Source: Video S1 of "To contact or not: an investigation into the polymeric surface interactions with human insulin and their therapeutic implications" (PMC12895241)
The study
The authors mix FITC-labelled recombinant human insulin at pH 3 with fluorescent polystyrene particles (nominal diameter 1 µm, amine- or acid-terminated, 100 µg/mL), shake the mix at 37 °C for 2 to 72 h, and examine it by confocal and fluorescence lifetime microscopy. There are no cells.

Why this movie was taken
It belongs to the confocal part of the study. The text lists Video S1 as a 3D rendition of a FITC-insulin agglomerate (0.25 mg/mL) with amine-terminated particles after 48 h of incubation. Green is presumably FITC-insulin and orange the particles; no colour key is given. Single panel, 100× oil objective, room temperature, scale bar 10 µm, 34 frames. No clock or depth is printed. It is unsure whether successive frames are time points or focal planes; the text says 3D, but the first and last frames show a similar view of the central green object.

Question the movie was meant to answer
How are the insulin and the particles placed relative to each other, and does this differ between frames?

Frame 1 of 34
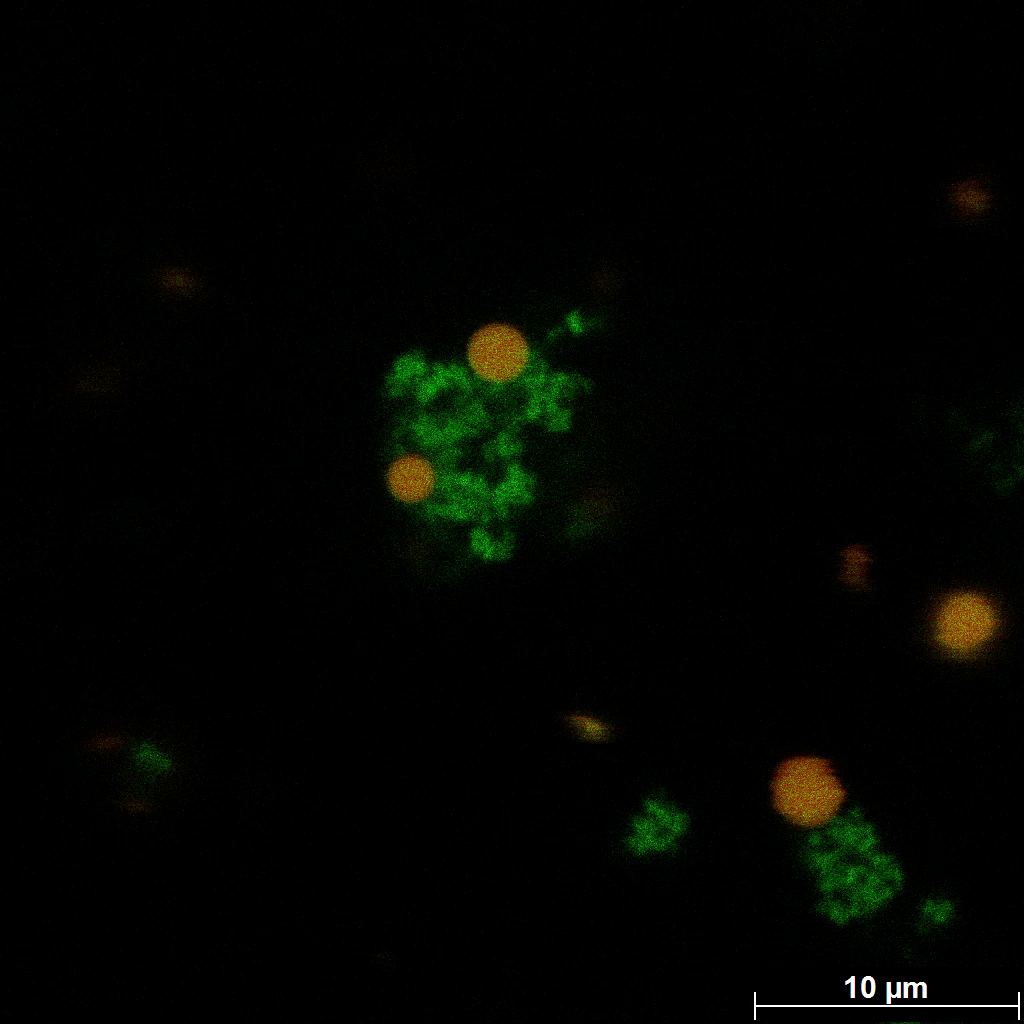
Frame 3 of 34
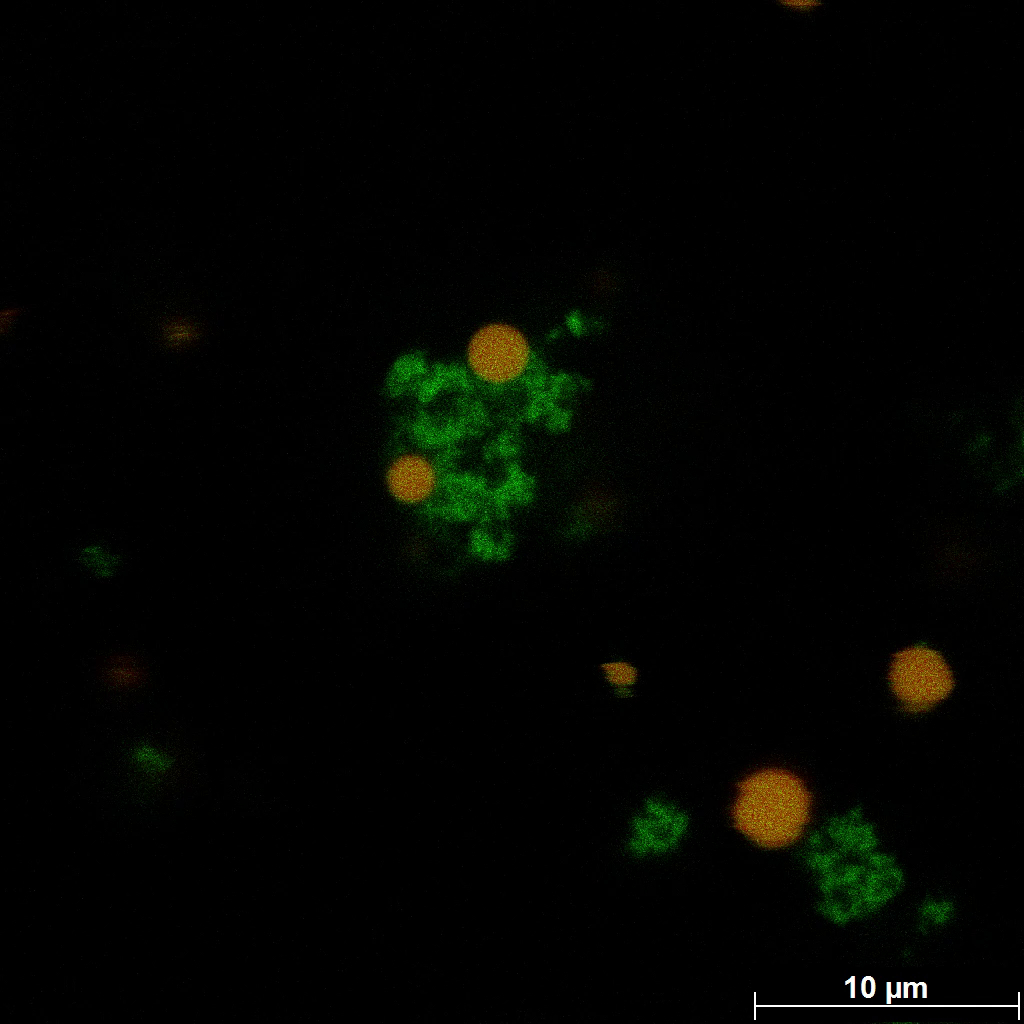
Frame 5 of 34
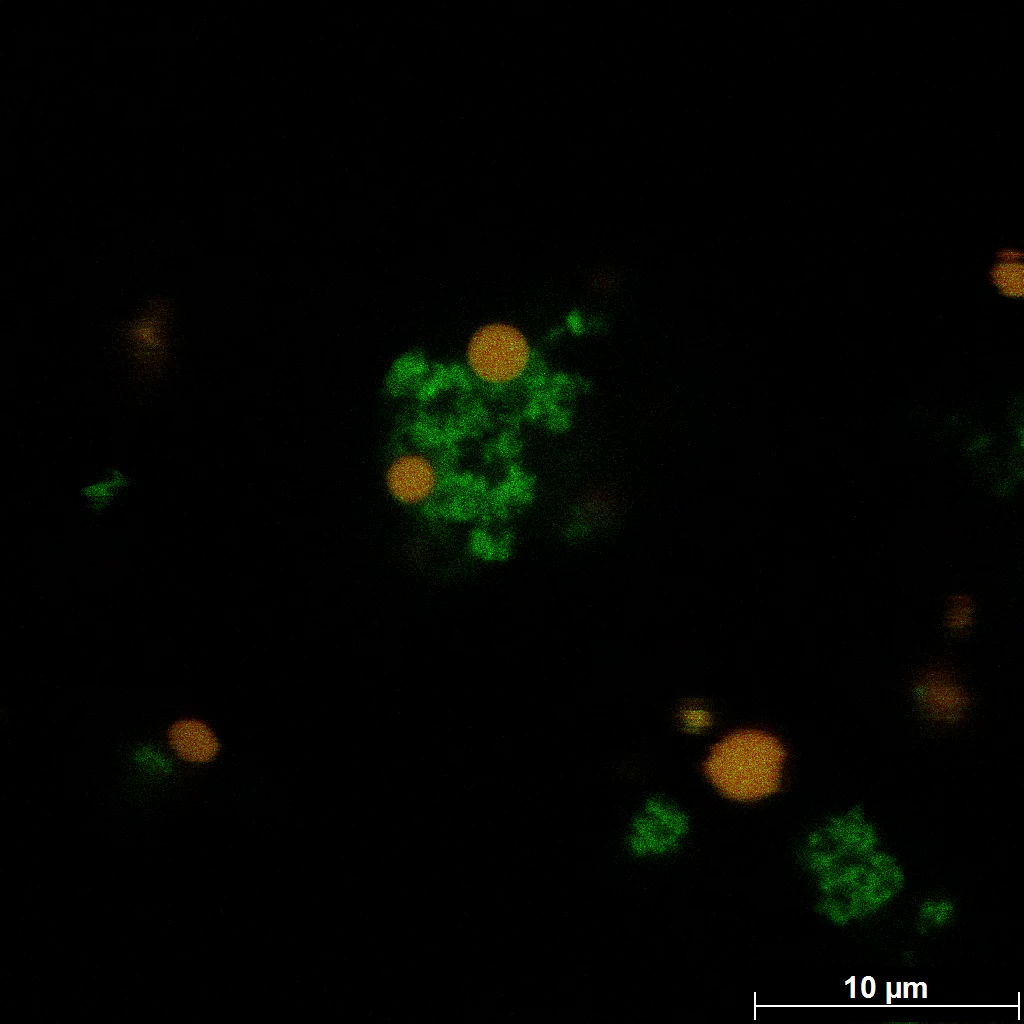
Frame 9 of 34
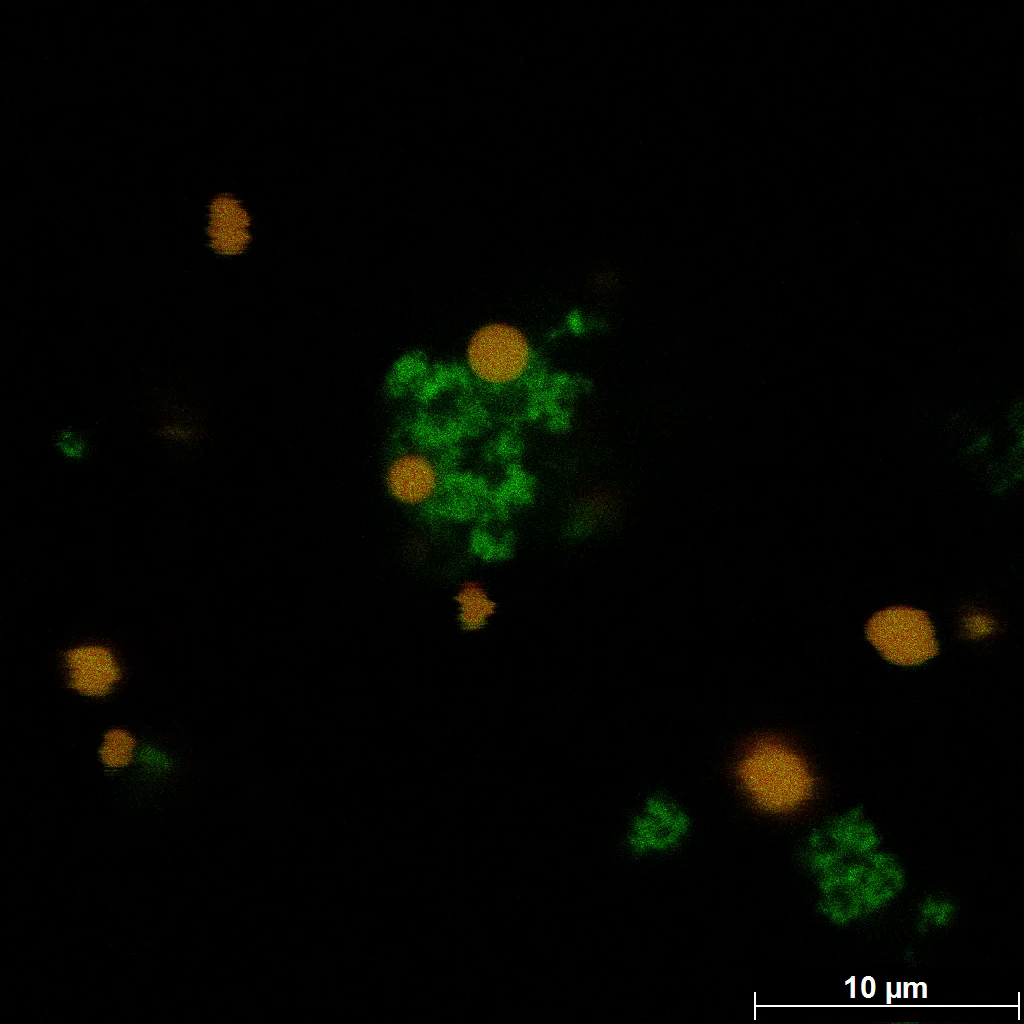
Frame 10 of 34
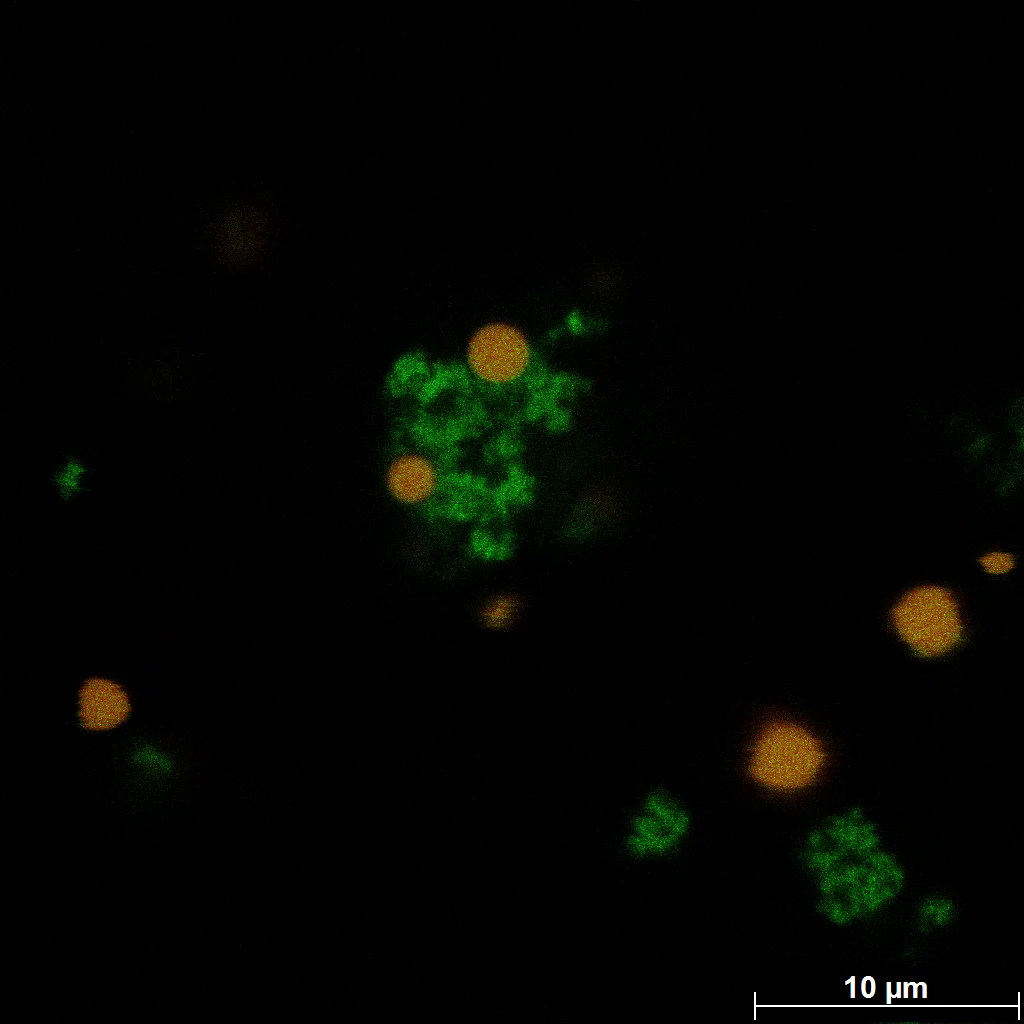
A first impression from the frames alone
Two in-focus particles are held throughout, yet no free particle is durably captured. Seen: the same two marginal particles keep their places and round outlines in every frame. Free particles reach or nearly reach insulin (frames 1-4, 9, 22, 26-28) and leave each time; the frame 34 meeting is unresolved. Established: adhesion can depend on exposed hydrophobic surface, charge and contact time. Inference: the held particles may have been trapped during growth under shaking, with the mature insulin surface now non-sticky or the free particles passivated by a protein layer. Only two held particles are sharp and the movie is probably short, so slow capture is not excluded.

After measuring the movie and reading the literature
Bound plastic beads stay; passing beads drift away
Over roughly one minute, two sharply imaged plastic beads stay locked to a clump of insulin, while free beads come close in 11 followed encounters and leave each time, which is no more than chance passing and slow sticking would give.

The decisive tests, late addition of particles, depth over time, rinsing, and hours of recording, cannot be run on these files. The movie therefore cannot say why some particles are held and others are not.

What is seen. Two of two sharp particles on the rim of the large insulin agglomerate stay there in 34 of 34 frames, following its drift to within 2-4 nm. Three dimmer static orange objects nearby have a colour far more orange than insulin alone. They are probably more particles out of focus, but two lie 0.75-1.2 µm from thresholded insulin, so their attachment is not shown. Free particles move about a micrometre per frame. By one fixed rule they approach insulin in 12 episodes. Eleven can be followed and none ends in a hold; the last, in frame 34, is cut off by the end of the file. Only seven of the twelve are at sharply focused insulin, and three of those probably come from one large particle.

Results that count against a strong reading. The number of close detections, 23 of 175, is what randomly shifted insulin masks give (mean 27.9, range 6-50). Steps near insulin are not shorter; if anything they are longer (p=0.04, very few steps). So there is no sign of even brief sticking, and many 'contacts' may be particles passing at another depth.

What it means. The supplement calls this a 'dynamic scene', and the motion fits a time series. Assuming Brownian motion in water, I infer 45-90 s in all, against 48 h of incubation. A rough estimate of 900 encounters in 48 h implies sticking well under 1% and essentially no captures expected here. That estimate underpredicts the approaches seen, so it is an order of magnitude only. Both partners are reported positive at pH 3, which makes inefficient sticking the ordinary expectation. Trapping during growth and a protein coat remain possible and untested: one free particle shows a green rim patch, while the particle with the best approaches shows none of its own. The agglomerates are immobile, perhaps on the glass, which may help to hold particles; but no steady particle was found well away from insulin.

Repeat and literature. The only other movie is a rotated z-stack. The source shows trapped particles but counts no encounters. Attachment efficiency below one is standard. What is left as new is a small count in one field. The description is mostly right, the explanation ordinary, and the interest low.

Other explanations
1. Trapped during growth, mature surface now non-sticky (first reader), about 10%. For: held particles sit against the porous mass; the paper calls particles 'trapped'. Against: nothing separates early from late attachment. Test needed, not runnable: late addition. 
2. Free particles passivated by a protein layer, about 8%. For: ring-like lifetime signal on acid particles (Fig. 6), 'surface-adsorbed insulin' (Fig. 4b); free particle L2 has a patchy excess-green rim, up to 18.6 in frame 8. Against: L1, with the clearest approaches, has no such rim except one sector in frame 1 where it faces insulin. A thin layer could be missed, and colour mix and channel offset limit the test. 
3. Apparent contacts are mostly projection or near misses, about 45%; can be true together with the best explanation. For: closeness is at chance level, 23 against 27.9 expected; step lengths do not shorten near insulin; free particles change brightness and size as they move in depth. Against: L1 in frames 1-4 and 25-28 is bright and near full diameter. 
4. Glass holds the particles, about 10% as sole cause. For: the large and mid-sized agglomerates share a drift below 2 px (the small one only noisily), while an 8 µm free body would move about 0.5 µm per frame; S2 has a few sharp, apparently isolated particles. Against: no steady orange object more than about 1.3 µm from insulin. 
5. Repeated or frozen frames: rejected; all consecutive frames differ.

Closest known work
Nearest: PMC12895241 (source, opened), which reports trapped particles in this sample; left as new is only a small count of approaches and the rigid co-drift of two particles. 
PMC11912305 (opened, passages): defines attachment efficiency as successful over total collisions and the reaction-limited regime, polystyrene with silica; same concept, bulk measurement, no insulin. 
PMC7925071 (opened, passages): tracks 1 µm beads by confocal in biofilms, some trapped at the coverslip; same kind of assay, other material. 
PMC10357556 (opened, passages): insulin agglomerates at pH 3, zeta +15±5 mV, colloidally stable; no particles. 
PMC11157486 (opened, one passage): PEG-gold nanoparticles co-localise with insulin fibrils at pH 3; no single encounters. 
PMC3742611, PMC9392779: search openings only, not opened.

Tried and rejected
B was first tracked in a wrong box and redone. Phase correlation on the agglomerate locked near zero and falsely gave relative motion of A and B; a least-squares shift removed it. The first near/far step test held a likely identity swap at frames 22-23 (p=0.014) and was repeated without it (p=0.04). The first draft's '4-8 approaches' was replaced by a rule-based 12, and its firm reading of three extra held objects was narrowed, because contact is not shown for two. Its remark that the detections staying within 0.2 µm included a contact was wrong: all 3 are 4-7 µm from insulin. L1 and L2 give different frame intervals, so the clock is approximate.

